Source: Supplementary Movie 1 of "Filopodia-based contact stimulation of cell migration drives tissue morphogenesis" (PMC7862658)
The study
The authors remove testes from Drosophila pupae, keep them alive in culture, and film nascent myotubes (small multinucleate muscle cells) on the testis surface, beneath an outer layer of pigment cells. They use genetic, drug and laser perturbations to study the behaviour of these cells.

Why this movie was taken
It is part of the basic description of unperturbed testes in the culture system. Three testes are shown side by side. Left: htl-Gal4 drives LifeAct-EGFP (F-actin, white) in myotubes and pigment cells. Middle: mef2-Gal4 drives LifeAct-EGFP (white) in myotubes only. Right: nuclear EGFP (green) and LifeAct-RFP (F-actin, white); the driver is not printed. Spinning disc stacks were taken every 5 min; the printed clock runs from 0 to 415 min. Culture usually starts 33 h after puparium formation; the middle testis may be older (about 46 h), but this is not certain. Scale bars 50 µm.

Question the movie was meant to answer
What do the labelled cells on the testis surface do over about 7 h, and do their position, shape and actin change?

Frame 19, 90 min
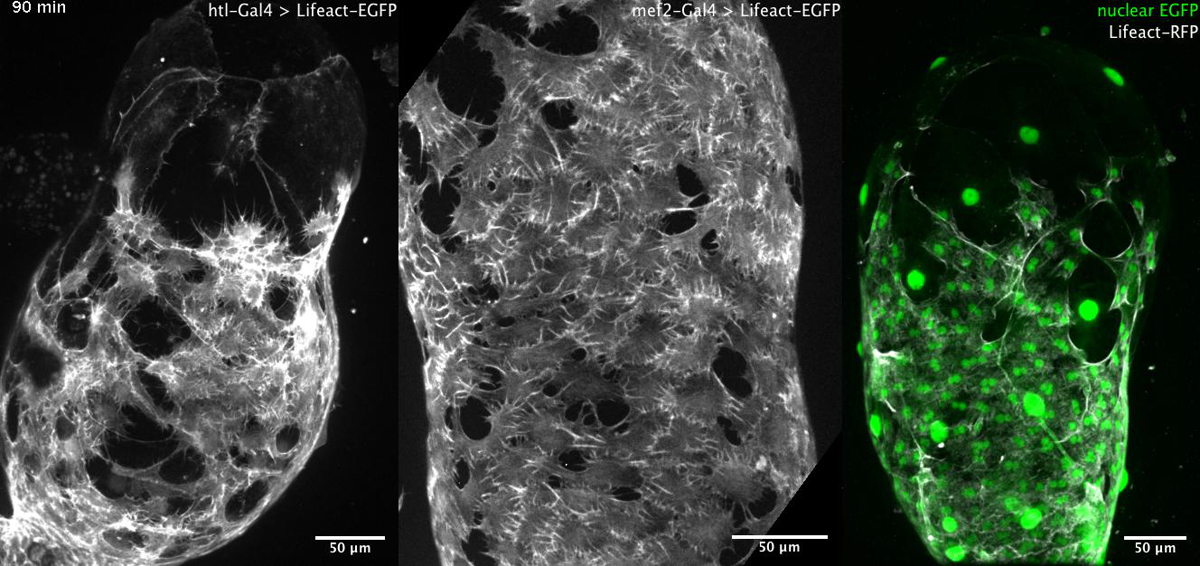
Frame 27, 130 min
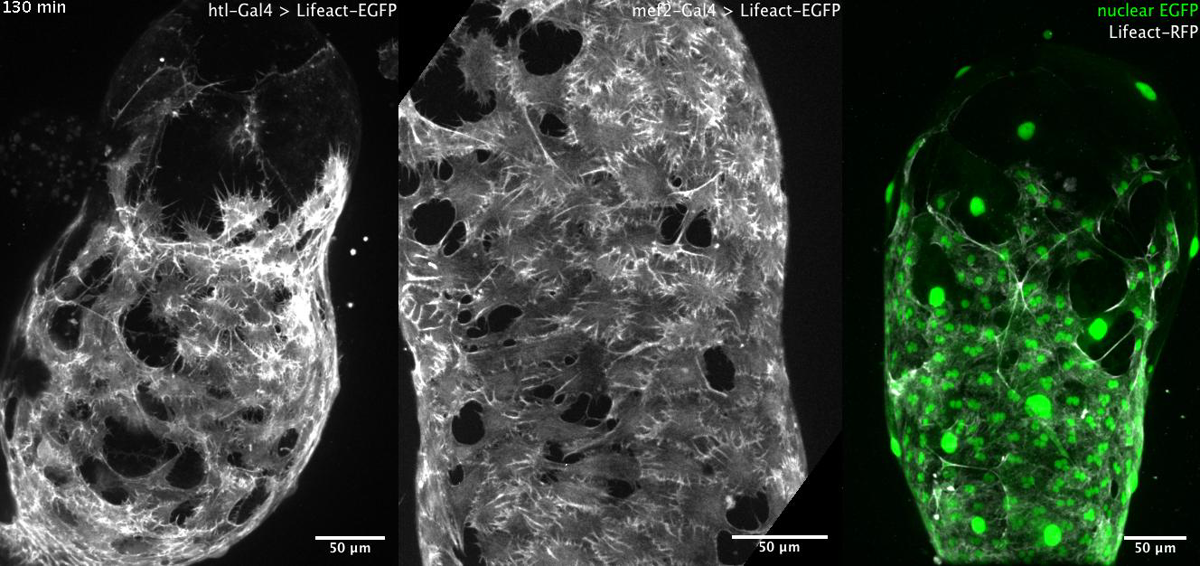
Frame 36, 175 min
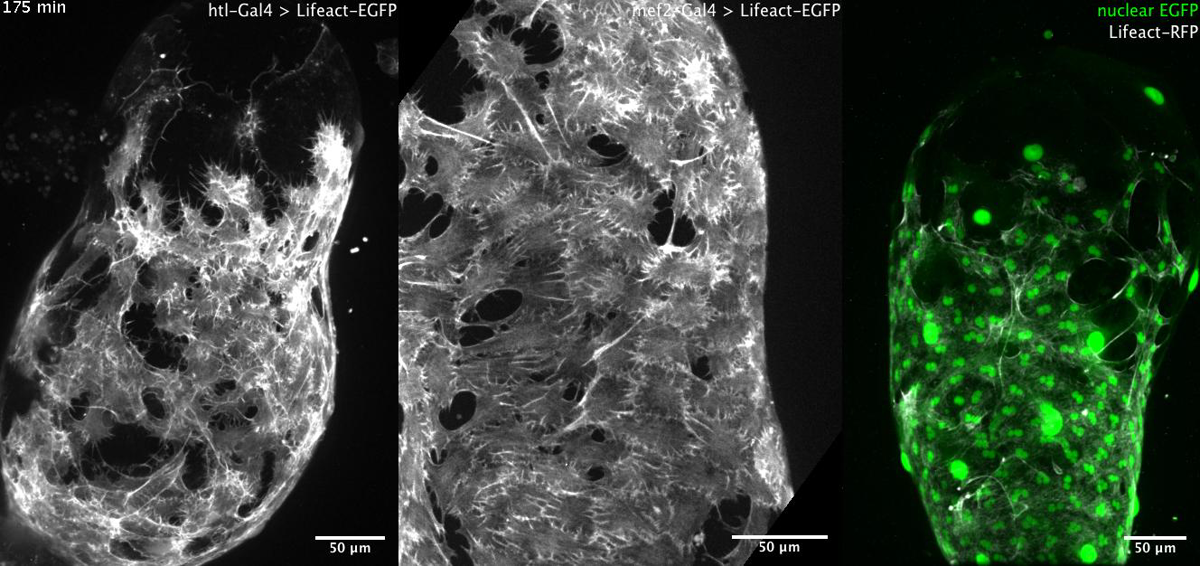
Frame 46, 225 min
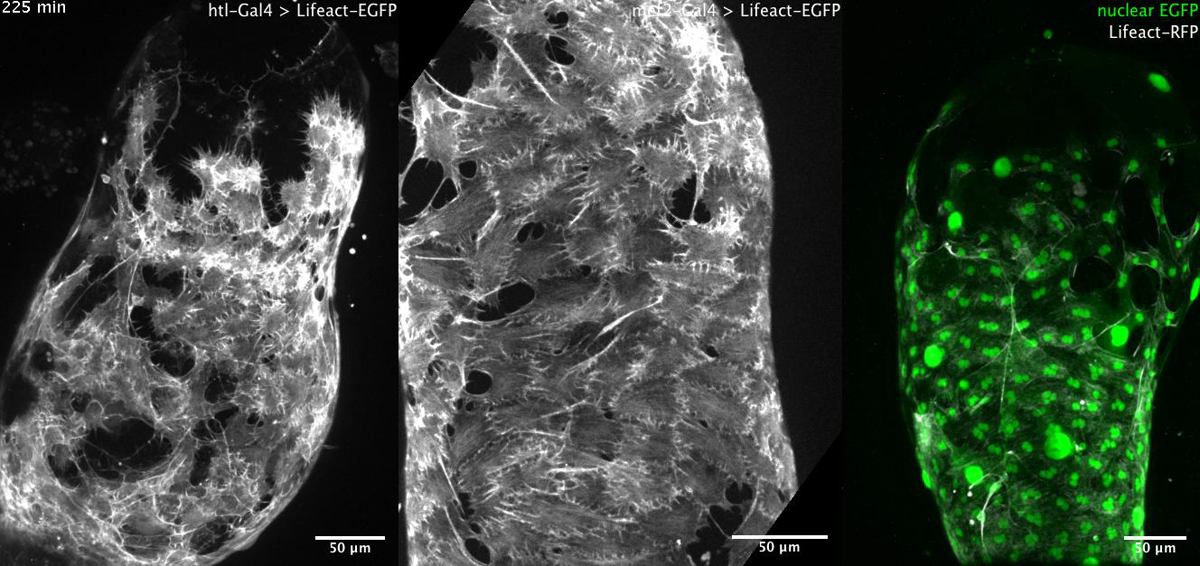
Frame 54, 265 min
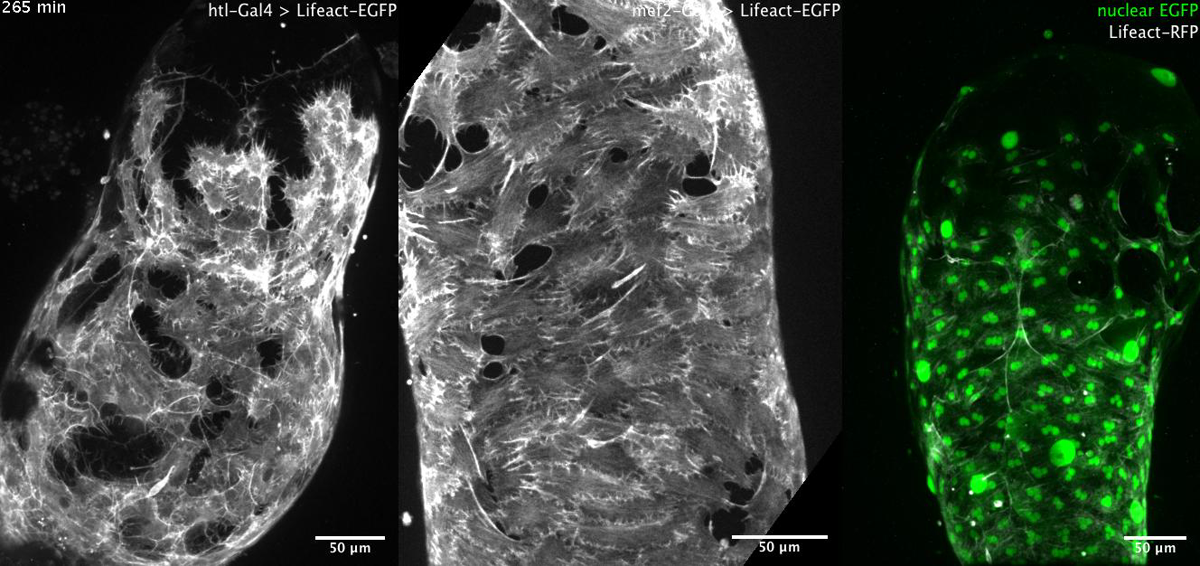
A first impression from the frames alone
A bristly LifeAct star forms on a pigment cell border and persists until the myotube front reaches it. Seen: from about 45-70 min, part of the thin apical outline becomes a branched, hairy node. It stays at nearly the same place for over 3 h while the outlines around it fade. The central spiky myotube group advances toward it and meets it by about 305-320 min. Notes describe a node on the right testis, but not this one. Inference: it could be a pigment cell corner with its own protrusions, a pigment cell shrinking out of the layer, or a small wound being sealed. A guess is that it acts as a landmark or adhesive spot for front myotubes. The meeting could also be chance, because the whole front moves that way.

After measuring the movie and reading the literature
Bristly actin knot between outer testis cells
In one filmed fly testis, a hairy knot of actin formed where two large outer cells meet and stayed put for hours; the muscle cells closed in around it and showed no sign of steering toward it.

What cannot be tested here comes first. The films are flat projections with one actin label on both cell types, so which cell owns the knot, and its depth, are inferred. No one ablated it, so any effect on the muscle front is untested.

The pupal testis is wrapped by large flat pigment cells; muscle precursors (myotubes) crawl beneath them toward the tip. In the left testis, one bristly star forms on a pigment-cell border, and it is real. A weak, hairy-edged network about 29 µm across appears beside the border by 40-75 min, then contracts onto it at 75-105 min to leave a branched knot. Signal more than doubles between frames 10 and 28 while the adjacent patch later fades. Net drift is 1.5 µm in about 3 h. Nearby borders lose 37-61% of their peak brightness between frames 22 and 37 while the knot holds, though it dims a little later.

The best reading is a pigment-cell flap that retracts and condenses on the border. In Movie 14, the only 1 of 4 opened movies with visible pigment-cell outlines, hairy flaps lie across borders and one junction compacts into a bristly knot. Against this, brightness between the split border lines does not show overlap, that testis was laser-treated, and the right testis of Movie 1 shows no clear knot. A shrinking cell, a sealed wound or a stuck stray cell remain possible.

Guidance of myotubes is not supported. Filopodia reach the knot by about 220-245 min, earlier than claimed. From frame 46 to 76 the front left of it advances 33 µm and the part under it 5 µm. The central tip mostly lies left of the knot and the leading lobe is elsewhere. The lag could suggest an obstacle, but the front also lags to the right of the knot and has equal clefts elsewhere. In Movie 14, myotubes close around the junction with a hole below it and then cover it, which does not decide. In Movie 15, large holes persist with no visible knot, and the paper reports that migrating sheets leave gaps. Chance is the default.

The knot is visible, unlabelled, in Fig. 1e. Figs 2-7 add nothing on it. Earlier work has pigment cells migrating over the myotubes, so protruding edges are unsurprising. Searches found no account of such knots. This is a real but minor observation, counted once, with one similar case. A pigment-only membrane label with depth would settle identity; ablating knots before the front arrives would test the obstacle idea.

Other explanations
1. Small pigment cell shrinking out or dying (about 0.15). For: box-like outline contracts, ring-like loops remain. Against: outline appears only after about 40 min; no nucleus or cell outline there at 0 min, though the middle cell is too dim to exclude one.
2. Small wound or hole being sealed (about 0.10). For: contracting outline, dissected tissue. Against: no hole at 0 min; the inside is a mesh.
3. Blood cell, stray myotube or debris (about 0.10). For: floating debris nearby, no depth data. Against: grows from local streaks, joins the border, drifts 1.5 µm in about 3 h.
4. Display, bleaching or projection artefact (about 0.05). Against: node holds while nearby borders fall 37-61%.
Separate question, effect on the front: landmark or attractive spot (about 0.05). Against: the front advances before the node forms; the right lobe (x 310-340) leads; the central tip shifts from x 246 (frame 28) to 210-223 (frames 37-46) and 216-218 (frames 66-76), away from x 249, with one exception, x 252 at frame 51. Local obstacle (about 0.2): lag under the node, but lag also to its right and clefts elsewhere. Chance (about 0.75).

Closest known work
Nearest, PMC7862658 (source, opened): same testis, knot visible in Fig. 1e, not mentioned in passages read. It reports that myotubes fill free space and leave gaps that close by actin cables, which can explain the hole under the node without any role for the knot. Left as new: only the description of the knot's formation and persistence.
PMC5769643 (opened, passages): pigment cells migrate from testis to seminal vesicle while myotubes pass beneath; makes mobile pigment-cell edges plausible; no actin knots in the passages read.
PMC11898445 and PMC4725342 (opened, 'pigment cell' search gave no match).
PMC3314956 (search abstract only, a check, not opened): lamellipodia-based migration of large larval epithelial cells during metamorphosis; different tissue.

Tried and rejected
Landmark: tested by front height and tip position; no steering to the node. Artefact: nearby borders used as control; no repeated frames. Overlap by brightness between split lines: came out against or undecided. Obstacle: not accepted. Lag also occurs right of the node and clefts occur elsewhere. Follow-up in Movie 14: myotubes close around the junction from both sides with a hole beneath it (frames 56-72) and cover it by frames 78-85, but the hole follows converging lobes and other holes are as large, so it does not decide. Movie 15: large holes persist with no visible knot, so holes do not require one.

